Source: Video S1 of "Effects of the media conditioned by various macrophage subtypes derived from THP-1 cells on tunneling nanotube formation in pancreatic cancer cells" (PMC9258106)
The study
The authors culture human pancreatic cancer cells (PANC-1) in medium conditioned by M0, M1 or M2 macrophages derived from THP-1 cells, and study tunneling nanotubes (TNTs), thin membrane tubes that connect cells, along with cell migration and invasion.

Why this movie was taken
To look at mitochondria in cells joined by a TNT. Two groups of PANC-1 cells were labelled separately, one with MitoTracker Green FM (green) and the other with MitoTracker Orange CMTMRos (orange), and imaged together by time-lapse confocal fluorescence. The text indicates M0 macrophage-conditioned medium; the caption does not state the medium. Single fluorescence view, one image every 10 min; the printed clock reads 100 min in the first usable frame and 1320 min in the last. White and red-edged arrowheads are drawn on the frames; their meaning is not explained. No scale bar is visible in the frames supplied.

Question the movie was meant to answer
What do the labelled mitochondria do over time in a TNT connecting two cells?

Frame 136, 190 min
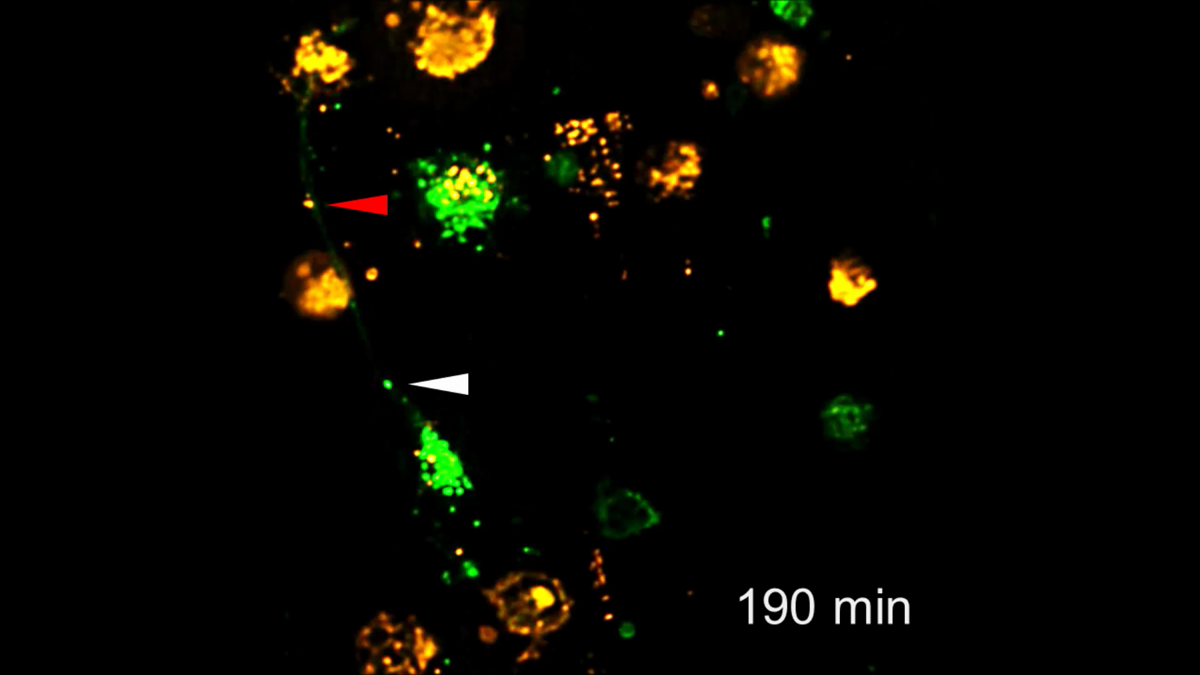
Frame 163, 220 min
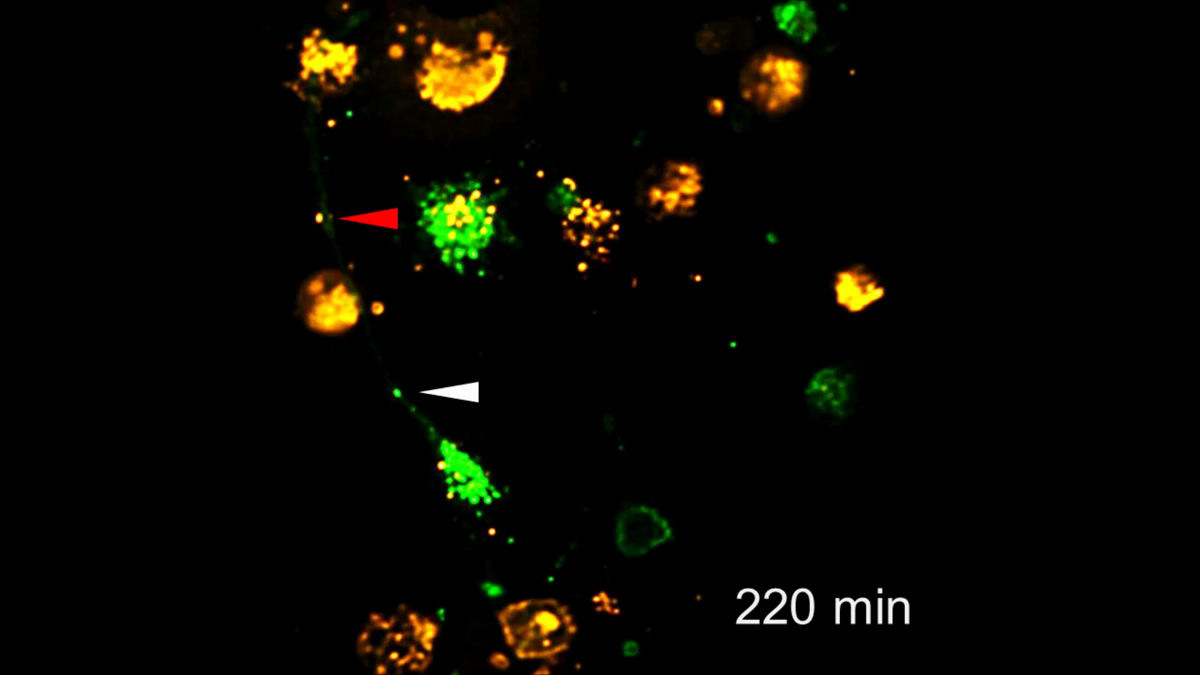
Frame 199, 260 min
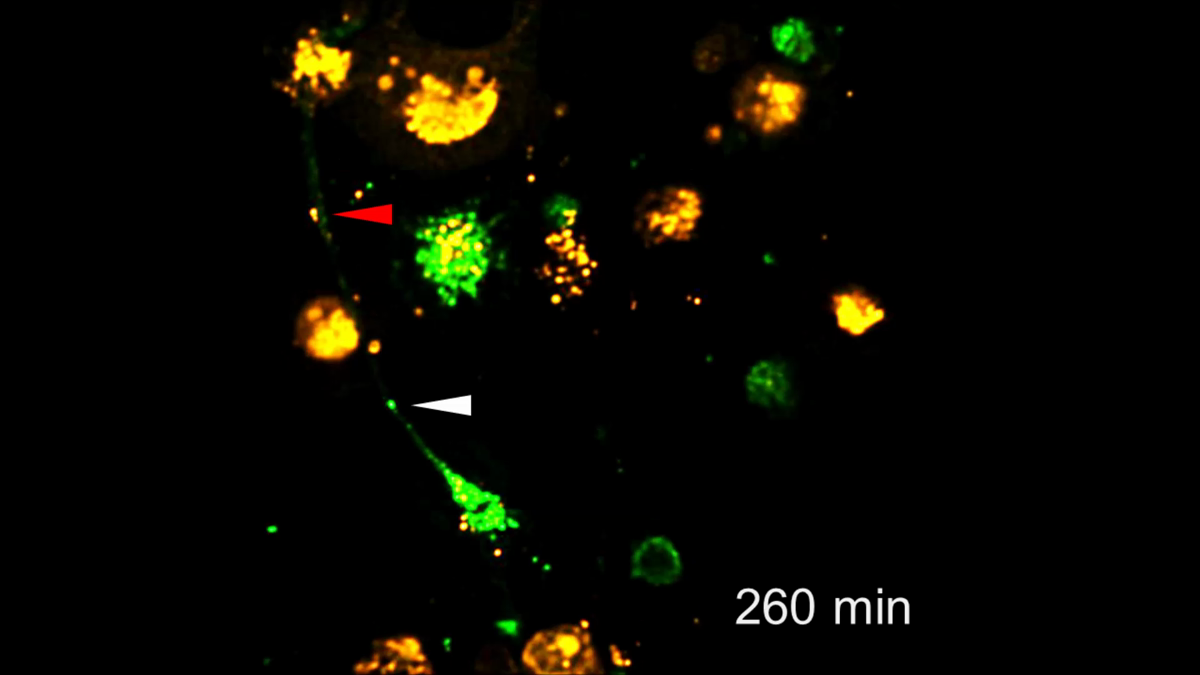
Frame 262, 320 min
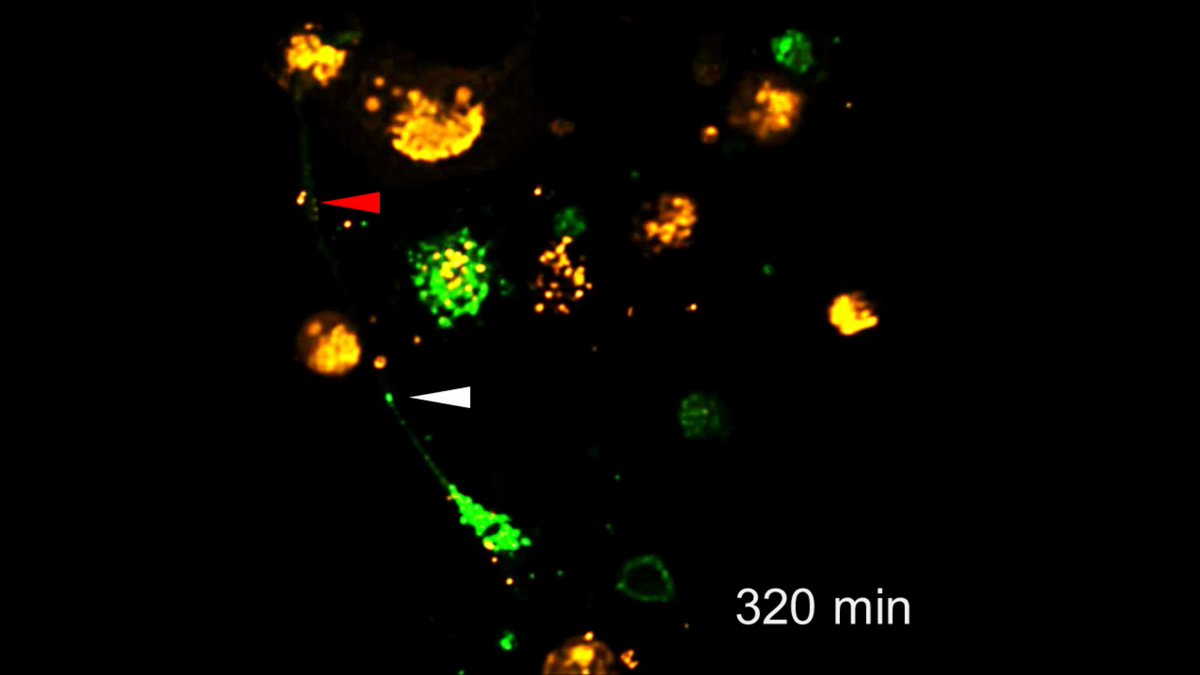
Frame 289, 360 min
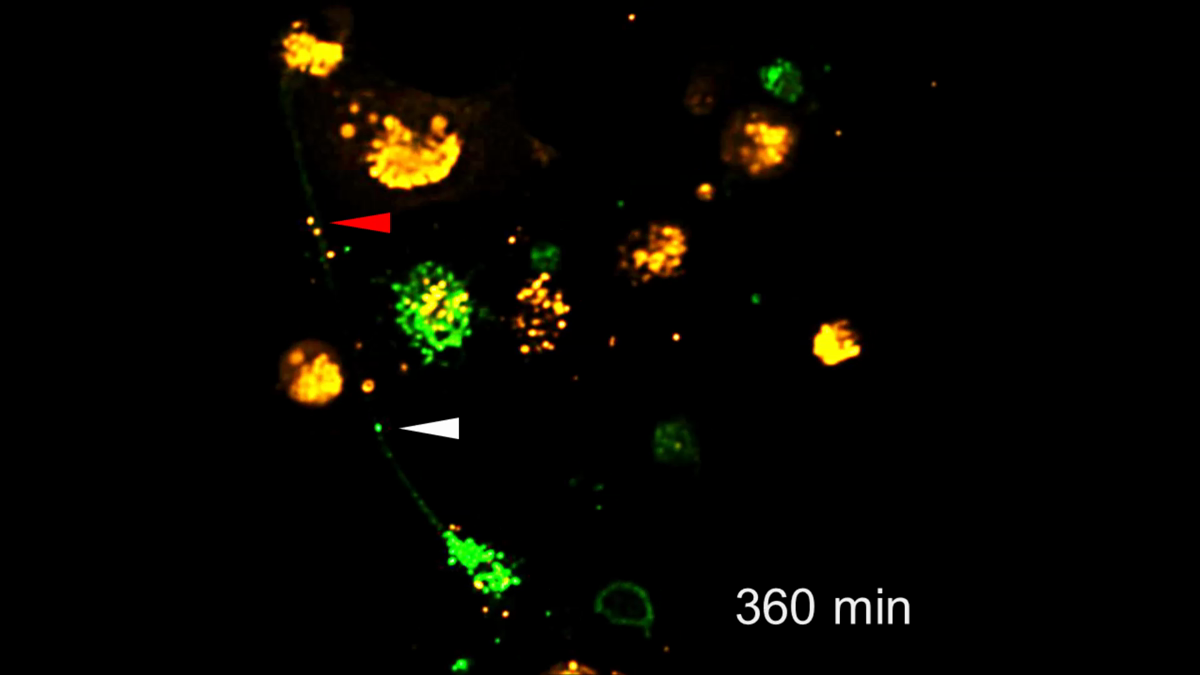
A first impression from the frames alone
A free Orange spot with a Green companion travels parallel to the bridge before touching it, then arrives where the Orange spots reverse. Seen: from about 190 to 360 min a loose Orange spot and a small Green spot stay side by side and move together from near the upper Orange cell toward the rounded cell. They gain more than one rounded-cell diameter on that cell while the marked Orange doublet follows the upper cell the other way or stalls. At about 350-360 min the Orange member reaches the tube, and from 370 min the Orange spots at the bridge all move toward the Green cell. Inference: the Orange movement that looks like cargo running inside the tube may have begun outside it, on an unlabelled protrusion, a retraction fibre or the cell surface. A mixed pair keeping its spacing also suggests both labels are held on one unseen vesicle, migrasome or fibre. The notes mention only the arrival.

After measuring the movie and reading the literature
Loose spot stops; the moving bridge meets it
In one event in one movie, a loose orange particle with a green neighbour moved about 17 micrometres beside the bridge between two cancer cells and then stopped, and the bridge swung sideways onto the orange particle while it rested.

What could not be tested comes first. There is one pair, one contact and one movie; no depth data or membrane dye, so inside, outside or above the bridge cannot be told. The test for what drove the pair came out negative, and the test for joining the bridge's cargo was equivocal.

The first reader saw a loose Orange spot with a Green companion travel beside the bridge between two PANC-1 cells and arrive where the bridge's Orange spots turned back. The pair is real, visible from about 150 to 360 min, 3-6.5 um apart. Against the rounded cell, the Orange member gains 60 px, about 17 um or just under one cell diameter. It does not glide: it rests at 200-240 min, jumps 8 um in one interval, slows, and rests again at 320-380 min.

Contact is made mainly by the bridge. With bright spots masked, the fitted tube line moves from x 319 to 341 between 320 and 360 min while the parked spot stays at x 344-348; the gap shrinks from 27 to 7 px, then closes at 370 min with a further tube shift and a small shift of the spot. The Orange doublet turns at 340-350 min, still 7-11 um away, so the free spot did not start the reversal. Nor does the pair mark a shared vesicle: at 370 min the Orange spot is in the row and the nearest Green spot is 64 px off.

Why the pair jumped is unknown. The paper's bright-field panel just beforehand shows the large Orange cell's margin close to it and no visible fibre, but no tracked cell or loose spot shares the jump, and the margin itself could not be tracked. When the central Green cell contracted at 360-370 min, four of four other loose spots, including the Green companion, left their places. Some may have belonged to that cell's thin sheet; this is inference.

Did the Orange spot join the bridge's traffic? Cluster signal fits doublet plus spot by 440-470 min but falls short at 380-410 min, with saturation. I put this at 0.55.

The paper reports two mitochondria colliding inside a TNT; the pair is unmarked in Fig. 4a-b, and no other figure or supplement legend addresses it. The nearest paper opened shows vesicles moving on neurite surfaces. What is left is a single example of a bridge sweeping onto a parked spot: a caution about calling every aligned spot tube cargo, not a mechanism.

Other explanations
(a) In, on or tethered to the central Green cell's thin sheet or fibres: 0.3. For: 4 of 4 loose spots (pG and three Orange) leave their places in the one step when that cell contracts, and its dim halo then becomes visible; granules and vesicles surround it at 240 min. Against: the Green mitochondrial mass moves only 3 px during the pair's 45 px displacement; where the 4 spots went was not tracked; pO did not follow.

(b) Unlabelled retraction fibre or protrusion running toward the rounded cell: 0.2. For: spacing kept to several um; a fibre below resolution is not excluded. Against: none visible at the pair at 240 min; one jump then rest; the members part at 370 min.

(c) Both labels on one vesicle or migrasome: 0.05. Against: two resolved spots 3-6.5 um apart that part.

(d) Fluid flow or floating debris: 0.1. For: the 240-250 min step is abrupt and not shared with tracked cells. Against: position then holds to 1.4 px for 60 min.

(e) Different particles at different times: below 0.05 for pO to 360 min, though the 240-250 min link spans 28-35 px; identity after 370 min is uncertain, and single Green spots at 370-410 min may be others.

(f) The Orange reversal begins with the free spot: about 0.05; the doublet was beside the tube from about 120-150 min and turns before contact.

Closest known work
Nearest opened paper: PMC8275823 (D'Arrigo 2021; passages opened). Large astrocyte vesicles move on the outside of neurites at 0.011-0.412 um/s, with optical recapture of EVs on the cell body proving outside position there. Same: extracellular particles can use a process. Differs: here the particle is at rest and the bridge comes to it; inside or outside is untested. Left as new: one example of a bridge sweeping onto a parked dye-positive spot.

PMC9258106 (source; relevant passages and figures opened): same movie; does not mention the pair.

PMC9786993 (migrasome review; passages opened): migrasomes adhere to the dish on retraction fibres and can carry damaged mitochondria. Possible identity only; no sweeping bridge.

PMC10917768 (passages opened): MitoTracker Red and Green signal can transfer without genuine mitochondria, so a dyed spot need not be one.

PMC5299216 (passages opened): beads on a lamellipodium edge are carried rearward, opposite to being pushed ahead; this counts against simple surface attachment to the large cell.

PMC13030966 (abstract opening only, not opened): MitoTracker transfers independently of mitochondria.

Searches for particles captured by a laterally moving nanotube returned no match; these searches cover titles and abstracts only.

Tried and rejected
Automatic pair tracking after about 290 min was discarded: it jumped to the doublet or followed nothing real. The first tube-position estimate was faint at 330-340 min and was replaced by a masked line fit. The large cell's margin was measured twice, both erratic. Co-movement with the Green cell, large Orange cell, upper cell and three loose spots was tested: high level correlations but step correlations -0.19 to 0.29, so no driver is claimed. Adding Orange intensities after contact gave too little signal at 380-410 min and about the right amount at 440-470 min, with saturation, so joining is not claimed as shown. No fibre seen in the bright-field panel at its resolution.

